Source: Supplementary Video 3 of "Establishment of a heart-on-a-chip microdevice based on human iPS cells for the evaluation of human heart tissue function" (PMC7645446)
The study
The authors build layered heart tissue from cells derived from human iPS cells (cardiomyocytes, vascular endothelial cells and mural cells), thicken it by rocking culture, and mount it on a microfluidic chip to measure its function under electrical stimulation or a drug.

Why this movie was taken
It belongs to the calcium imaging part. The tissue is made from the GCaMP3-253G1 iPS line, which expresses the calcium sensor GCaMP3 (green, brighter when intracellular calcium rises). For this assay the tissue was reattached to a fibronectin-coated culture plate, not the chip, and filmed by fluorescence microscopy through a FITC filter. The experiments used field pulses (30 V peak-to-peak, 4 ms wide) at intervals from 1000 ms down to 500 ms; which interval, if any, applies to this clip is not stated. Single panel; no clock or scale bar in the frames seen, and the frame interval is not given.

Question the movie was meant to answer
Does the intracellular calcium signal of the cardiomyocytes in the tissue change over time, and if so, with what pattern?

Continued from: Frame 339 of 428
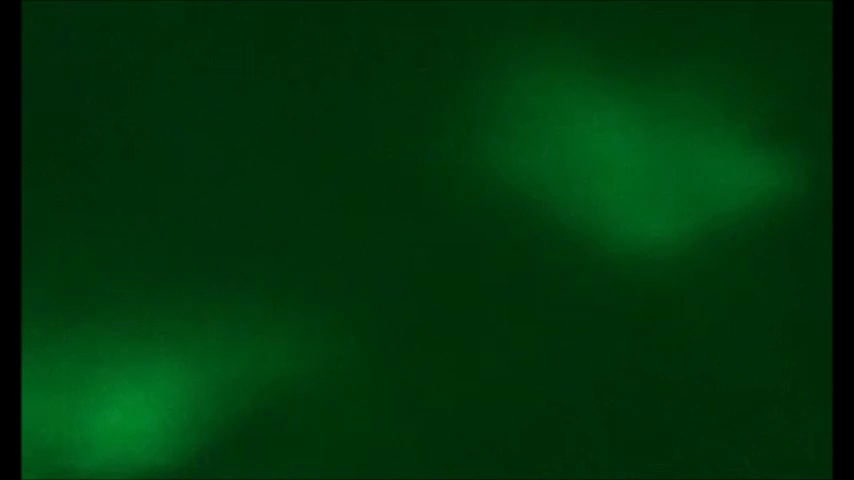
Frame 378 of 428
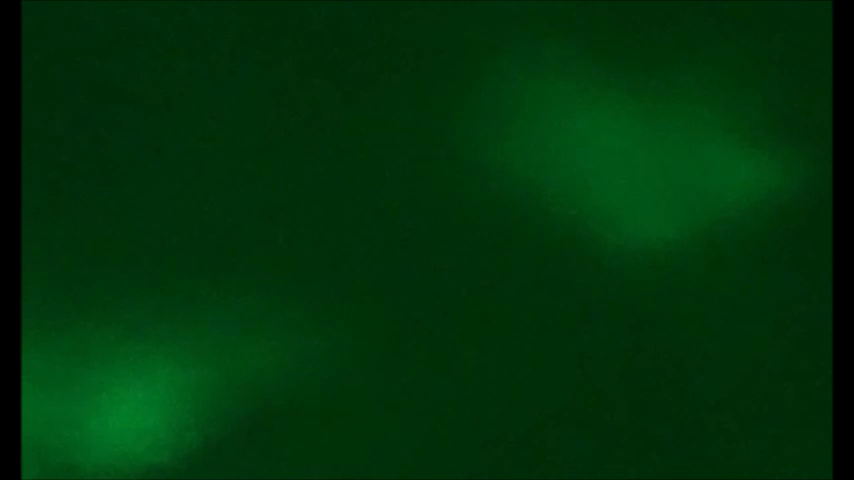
The cardiomyocytes finish clearing their fifth calcium transient and rest in diastole. GCaMP3 fades in both patches, fastest before about frame 352 and only slightly until about 359 to 365. It then stays nearly flat through frame 378, so SERCA and the sodium-calcium exchanger have probably brought removal back into balance with leak and entry. The broad patch loses signal across its whole extent, with no region visibly holding calcium longer, although blur could hide slow single cells.

The smaller patch recoils only slightly more, early in the fade, then holds still, so most relaxation came before the sensor's signal reached rest.

No extra release is visible in this pause, as in the earlier ones. Nor has a sixth rise begun, which makes this cycle at least about 63 frames from the fifth onset. At 66 to 69 frames per beat, the next raised image is due around frames 381 to 384, so its absence so far is not a missed beat.

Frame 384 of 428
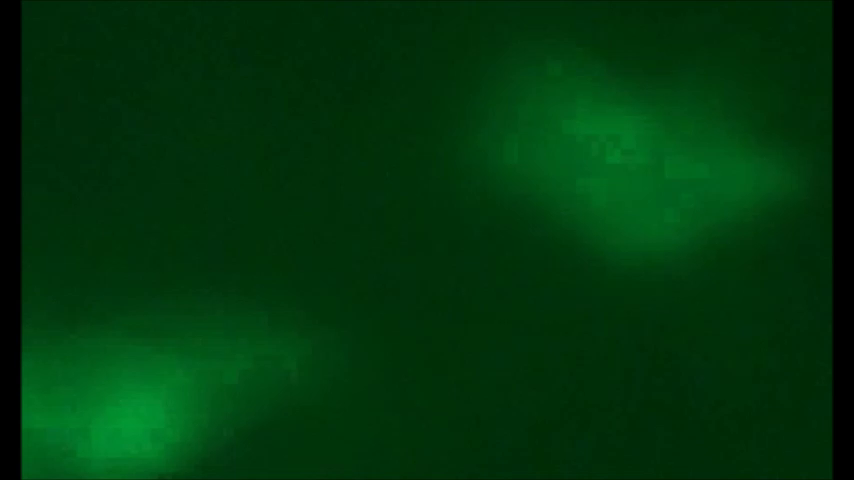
The cardiomyocytes have fired a sixth calcium transient, ending the diastolic pause. GCaMP3 is now clearly above rest through the whole broad patch and in the smaller one, including its dimmer flank, while the area between stays dark. A new action potential has probably opened L-type channels and triggered sarcoplasmic reticulum release in both patches within the last image step. The smaller patch is again further along its own rise, near three quarters of its earlier height against about half for the broad patch. It may therefore lead by less than one image step, though saturation of its bright signal could mimic that. The blocky bright spots are compression, not sites of origin.

The smaller patch has shifted toward the near edge by about a third of its usual excursion, so contraction is under way but behind calcium.

The onset falls inside the predicted window, which confirms that no beat was missed. From the third onset to the sixth, three cycles span about 204 frames, or 67 to 69 per beat. This narrows the average period and strengthens the case for a near-regular rhythm, but field pulses and a steady intrinsic pacemaker both remain possible.

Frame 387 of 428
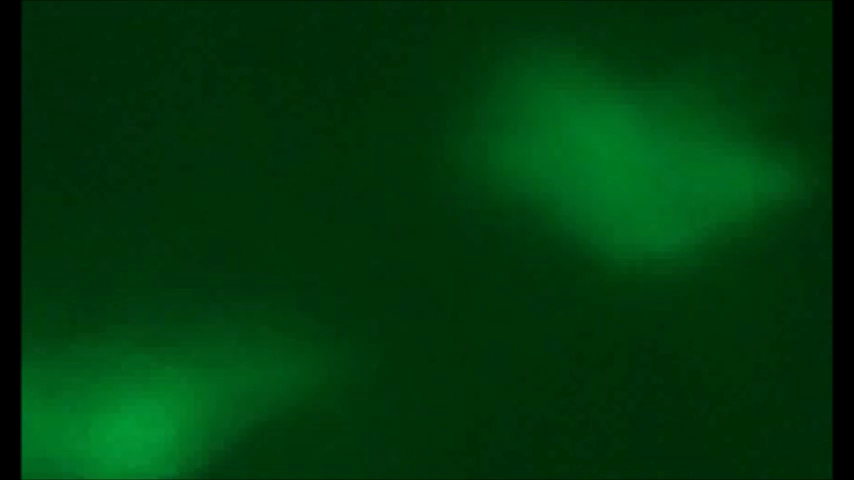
The cardiomyocytes are still in the upstroke of their sixth calcium transient, with entry and release outpacing SERCA and the sodium-calcium exchanger. GCaMP3 climbs across the whole broad patch within three frames, to near its earlier crest level, while the area between the patches stays dark. The signal is almost unchanged for two frames before this jump because the image is repeated, so the step says little about how fast release really is. The blocky spots have merged into an even glow, so they were not sites of origin, though a fast wave remains possible.

The smaller patch brightens mainly along its dimmer flank, with little change at its core, and makes its largest move toward the near edge, covering more than half of its usual excursion in this one step. That fits force building behind calcium, as in earlier beats: most of the movement comes after most of the calcium rise. The broad patch shifts the same way, but less.

The crest is not yet established. Adding 67 to 69 frames to the fifth crest puts it near frames 388 to 394.

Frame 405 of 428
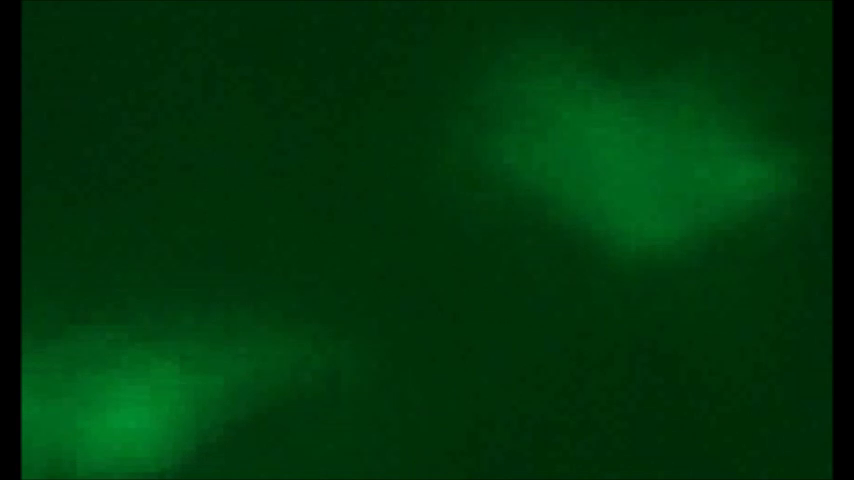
The cardiomyocytes crest in their sixth calcium transient and turn to clearing it. GCaMP3 stays near its maximum in the broad patch from about frame 390 to 393, eases slightly by 396 to 399, then fades clearly in both patches by frame 405, though probably still above rest. SERCA and the sodium-calcium exchanger have probably overtaken entry and release. The broad patch dims throughout with no front visible. Its lower margin also draws back, but dimming alone could cause that.

The smaller patch lies furthest toward the near edge around frames 390 to 396, and recoils mainly between 399 and 405. Relaxation again trails the first decline in calcium, a sixth time in six beats, so the ordering of calcium and force is reproducible.

The crest falls inside the predicted window, roughly 65 to 72 frames after the fifth. Five similar intervals now support a near-regular rhythm, still without distinguishing field pulses from an intrinsic pacemaker.

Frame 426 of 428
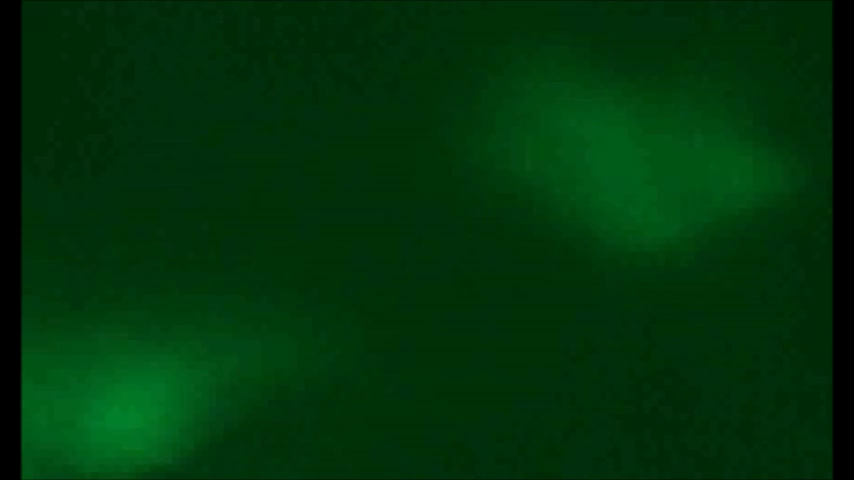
The cardiomyocytes finish most of the clearing of their sixth calcium transient and return toward diastole. GCaMP3 fades in both patches until about frame 417, then barely changes through frame 426, at a level still about a tenth of a transient above the pre-beat rest. SERCA and the sodium-calcium exchanger have probably brought removal close to balance with leak and entry, but the last images are almost identical, so the end of the fade may simply not be recorded. The broad patch dims throughout, and no extra release interrupts the decline. The smaller patch moves back only slightly more, so most of its recoil again came before the sensor reached rest.

The movie therefore answers its question: the calcium signal cycles, with a fast shared rise, short crest, slower fall and quiet pause, six times at near-regular spacing. The seventh onset would be due around frames 451 to 453, after the clip ends, so its absence says nothing. Pacing remains undecided: one beat per pulse at 1000 to 500 ms intervals would require roughly 66 to 138 video frames per second of real time, or about 22 to 46 distinct images, and that rate is not given.

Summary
Cardiomyocytes couple excitation to contraction through calcium. In cardiomyocytes generally, an action potential opens L-type channels, the sarcoplasmic reticulum releases more calcium, and troponin C binding starts shortening; SERCA and the sodium-calcium exchanger then restore rest. GCaMP3 shows only the calcium step, slowed by its own kinetics.

The tissue rested through frame 50, then fired six transients in two patches. The first appeared already near its crest at frame 51, its upstroke unresolved; the second crested at frames 117 to 125. Later crests fell near frames 189, 255, 321 to 325 and 390 to 393. From the second beat on, half-rise times were 67 to 69 frames apart. Each resolved upstroke was shorter than its decline, and quiet diastole separated the beats. In those five beats the smaller patch moved after calcium began rising. In all six it recoiled during the calcium fall, probably through contraction and relaxation. The broad patch moved the same way by about a third as much. By frame 426 the signal was within about a tenth of a transient of rest. Action potentials, channels and pumps were inferred, not imaged.

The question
Yes: the intracellular calcium signal changes, as repeated near-regular transients with a fast rise, short crest, slower fall and flat pause. The movie answers this clearly for the pattern and only partly for its timing. Frame 24 shows rest, 51 the first raised signal and 69 its decline; 180 to 201 show a third beat from onset to decline, and 223 to 239 a pause. Frames 246, 315 and 384 show later rises, and 426 the near-return to rest. Both patches cycle together within about one image step of three video frames. The signal stays above half height for about 20 of the 68 frames in a cycle. Without a frame interval, rate and decay time are unknown, and regularity alone cannot separate pacing from spontaneous beating. Blur prevents assigning the signal to single cells.

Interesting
1. Both patches fire almost together across a dark gap, and both shift in the same direction. Dim or out-of-focus tissue may connect them, or a field pulse may drive both. In all five resolved beats the smaller patch reached half of its rise about one video frame earlier, less than the image spacing. That could be conduction from its side, or only saturation and motion in a brighter patch. Near-simultaneous timing is well supported, the lead and the cause are not. Faster imaging with pacing off, then gap-junction block or a cut between patches, would test this.

2. The smaller patch is brighter at rest but gains less per beat. It may have more sensor, more constant background, or higher resting calcium with weaker release. I am confident of the difference, though displayed brightness may not be linear and the patch moves partly out of the field. Ratiometric calcium imaging, a calcium-insensitive reference and cardiomyocyte staining would separate these.

3. Recoil of the smaller patch is mostly finished while a good part of the GCaMP3 signal remains, up to about a third in some beats. Slow sensor kinetics are likely: in beating neonatal cardiac myocytes GCaMP3 took about three times as long to decay as a faster variant [PMC4630588]. Residual calcium too low to hold force is also possible. I am moderately sure of the order, because focus and motion affect brightness. A faster indicator with simultaneous force recording, with and without a myosin inhibitor, would test it.

